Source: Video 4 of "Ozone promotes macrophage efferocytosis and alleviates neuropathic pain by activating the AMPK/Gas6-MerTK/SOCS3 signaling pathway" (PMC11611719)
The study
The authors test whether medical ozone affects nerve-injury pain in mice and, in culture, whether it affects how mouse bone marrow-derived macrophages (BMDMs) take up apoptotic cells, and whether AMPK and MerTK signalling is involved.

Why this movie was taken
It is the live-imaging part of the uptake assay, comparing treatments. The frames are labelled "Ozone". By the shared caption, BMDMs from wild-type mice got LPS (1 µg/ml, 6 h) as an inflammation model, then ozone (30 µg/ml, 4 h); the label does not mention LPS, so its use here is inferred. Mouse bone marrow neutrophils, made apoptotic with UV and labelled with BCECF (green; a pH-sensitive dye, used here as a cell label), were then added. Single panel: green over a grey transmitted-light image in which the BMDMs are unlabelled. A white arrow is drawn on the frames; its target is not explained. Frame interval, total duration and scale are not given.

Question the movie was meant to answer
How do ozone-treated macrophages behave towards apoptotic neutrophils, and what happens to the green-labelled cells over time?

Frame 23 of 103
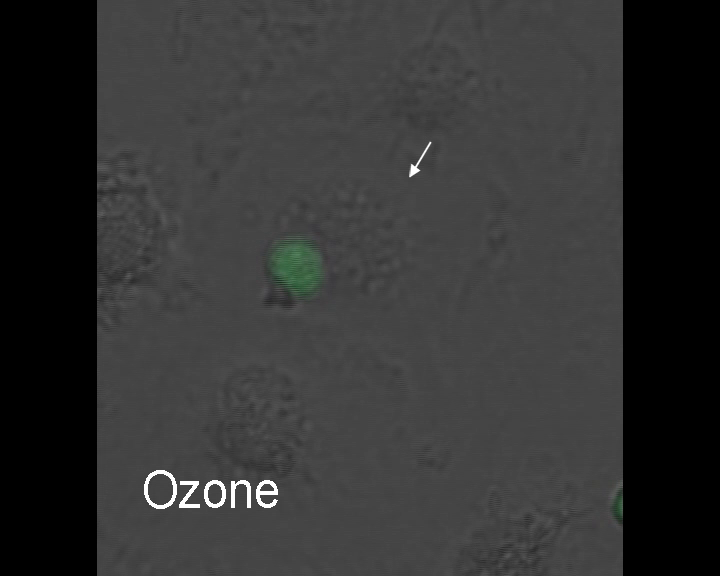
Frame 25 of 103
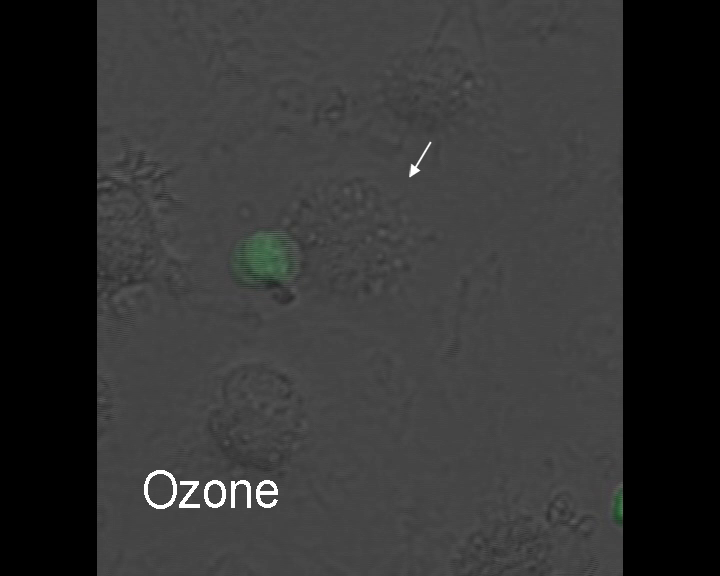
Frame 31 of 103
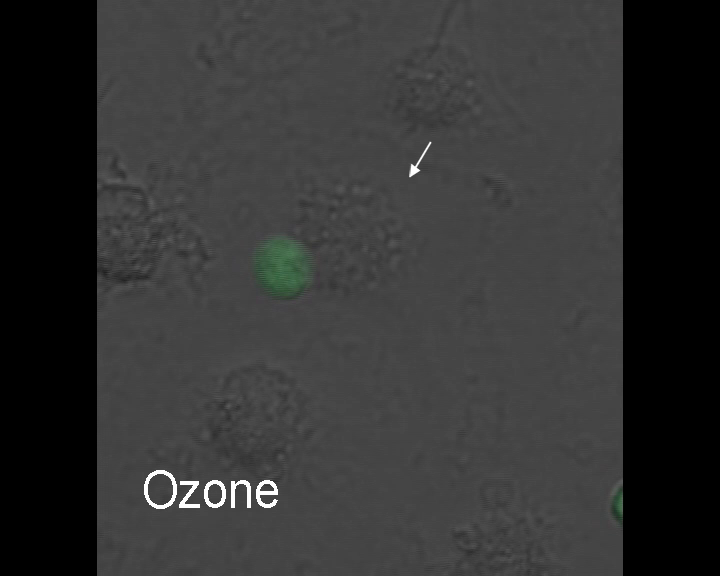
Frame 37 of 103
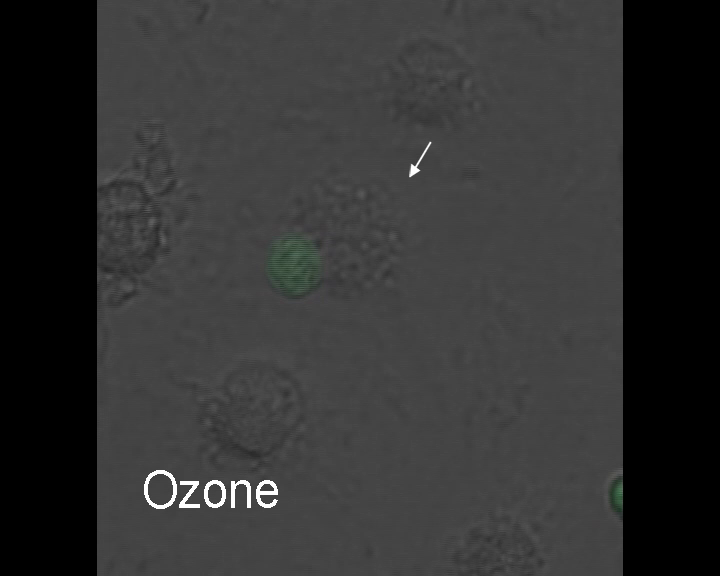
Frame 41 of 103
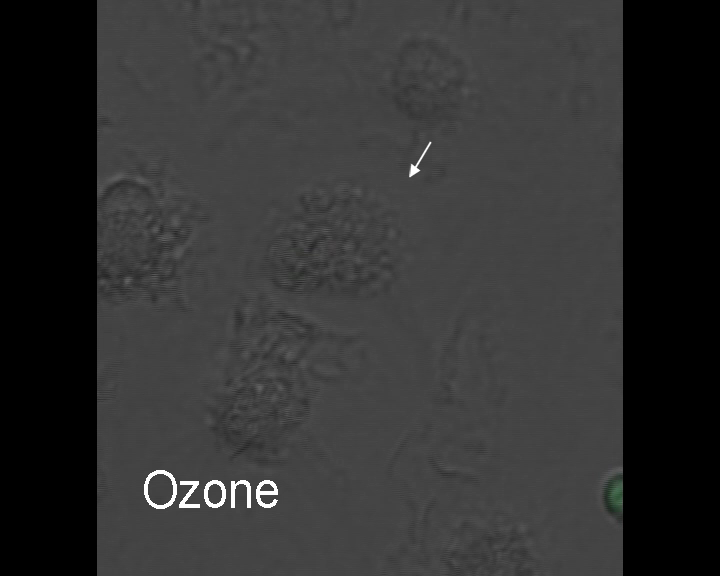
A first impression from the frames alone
Near-complete BCECF loss within a few frames, leaving a granular ghost at the macrophage's edge. Seen: the neutrophil is bright at frame 35, clearly dimmer at 37, mottled and almost dark at 38, and essentially without dye at 41. A rounded granular outline stays in place, and the second neutrophil stays bright. Established: BCECF is pH-sensitive, but it also escapes when a membrane fails. Inference: speed, retained size and the absence of a visible cup favour membrane rupture (secondary necrosis) over phagosomal quenching. If so, an uptake assay that scores dye loss would count lysis as clearance. The contact may also matter: a macrophage could damage a fragile corpse before engulfing it.

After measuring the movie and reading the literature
Dead neutrophil suddenly loses dye beside a macrophage
In a movie meant to show macrophages eating dead neutrophils, the main neutrophil lost nearly all its green dye within about two frames at the macrophage's edge and left a dark shell, which fits the corpse bursting but could also be very fast dye quenching during uptake.

What cannot be tested comes first: these movies contain no membrane-integrity dye, no pH-insensitive label and no macrophage-free well. Rupture is therefore inferred, not seen.

What is seen is clear. The main neutrophil's green signal is steady to frame 36 (78 thousand units), about half at 37, 7% at 38 and zero by 42. The other neutrophil in the field does not drop at that step. A granular round outline stays at the macrophage's edge for nearly 40 frames. Some frames are double images, so frame 37 may be a blend, and no absolute speed can be given.

The event repeats in one of five other movies opened. In LPS+Ozone (Video 3) four neutrophils lose their dye in about 4-6 frames. In all five sharp losses under 1% remains; in five slower fades at or within macrophages, in saline, AICAR and Video 3, 11-38% remains. One of the five dark shells stays a separate, sharply outlined cell with no visible macrophage around it. Green discs clearly grow beforehand in two of five, the main cell and one in Video 3. Growth followed by complete loss and a retained shell is what established knowledge predicts for secondary necrosis, and I put it at about 60%.

Several measurements pull the other way. In the other three sharp losses growth comes mainly during the fall, where blending and threshold can mimic it. One Video 3 cell loses about 30% of its signal before the sharp step and finishes within the macrophage outline; another has a round rim as it dims. A Video 6 disc grew without a sharp loss, and only three of five slow fades clearly shrink. The speeds of the classes approach each other, and a display threshold may hide residual dye. Rapid acid quenching on phagosome closure remains about 30% likely.

Two corrections to the first reader. The second neutrophil fades to below detection by frame 100 with no visible uptake, so green loss alone does not prove clearance. And Figure 3's index appears to count green bodies rather than dye loss, although its formula was not found.

The paper does not discuss the event in the text read. The nearest paper opened shows tracer efflux in secondary necrosis without phagocytes. What remains is a small new instance and a caution. That contact or ozone causes it is untested: sharp losses were in two of six movies, one field each, and contacting neutrophils in the LPS and CC movies kept their dye.

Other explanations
Rapid phagosomal acid quenching of BCECF (about 30%): for - established pH sensitivity; events C and D look close to internalised; a thin unlabelled macrophage membrane could be invisible in the main movie; against - residual <1% in 5 of 5, and ghost B separate in 1 of 5. A black display threshold could hide residual dye and weakens the residual argument. Focus or rotation change (about 5%): for - macrophages change appearance at 38-42 and neutrophil 2 jumps at 60-63; against - green does not return over 65 frames and the outline is visible. Bleaching (<2%): neighbour not dimmed at the same step. Compression or time blending (<3% as the cause; it does limit the speed estimate). Contact- or ozone-triggered rupture: a sub-case of the leading reading, untested.

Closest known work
Nearest opened: PMC8720079 (passages): apoptosis-driven secondary necrosis in L929 cells with efflux of loaded dextrans. Same - a loaded tracer leaves apoptotic cells as membranes fail. Differs - no phagocyte, no BCECF, neutrophils not used, gradual GSDME pores. Also opened: PMC11024195 epHero (passages): dyes do not sufficiently distinguish engulfment from acidification. Same - assay ambiguity; differs - quenching, not rupture. Abstract only: PMC10657445, swelling activates NINJ1 and permeabilisation including in secondary necrosis; PMC6396166, BMDMs engulf necrotic and apoptotic thymocytes equally; PMC4979515, secondary necrotic neutrophils release cytosolic stores. Left as new: only the instance - five abrupt BCECF losses in two movies of this assay, one with a visibly unengulfed ghost.

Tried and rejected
Row-parity test: uninformative after scaling. Neighbour-blend regression: fits every frame, not diagnostic. Focus proxy: flat, too coarse to use. Tracker failed on Video 3 E; the a check trace is used. My first version said that all five sharp losses showed swelling and that slow fades shrink. Rechecked: clear earlier growth in 2 of 5; clear shrinkage in 3 of 5 slow fades (Video 1 first, Video 6 object 5, Video 3 E), not at the steep step in Video 1 second (702 to 683) or Video 3 F (1090 to 1254). Both claims narrowed. Literature searches for phagocyte-contact lysis found no direct precedent, which cannot prove absence.

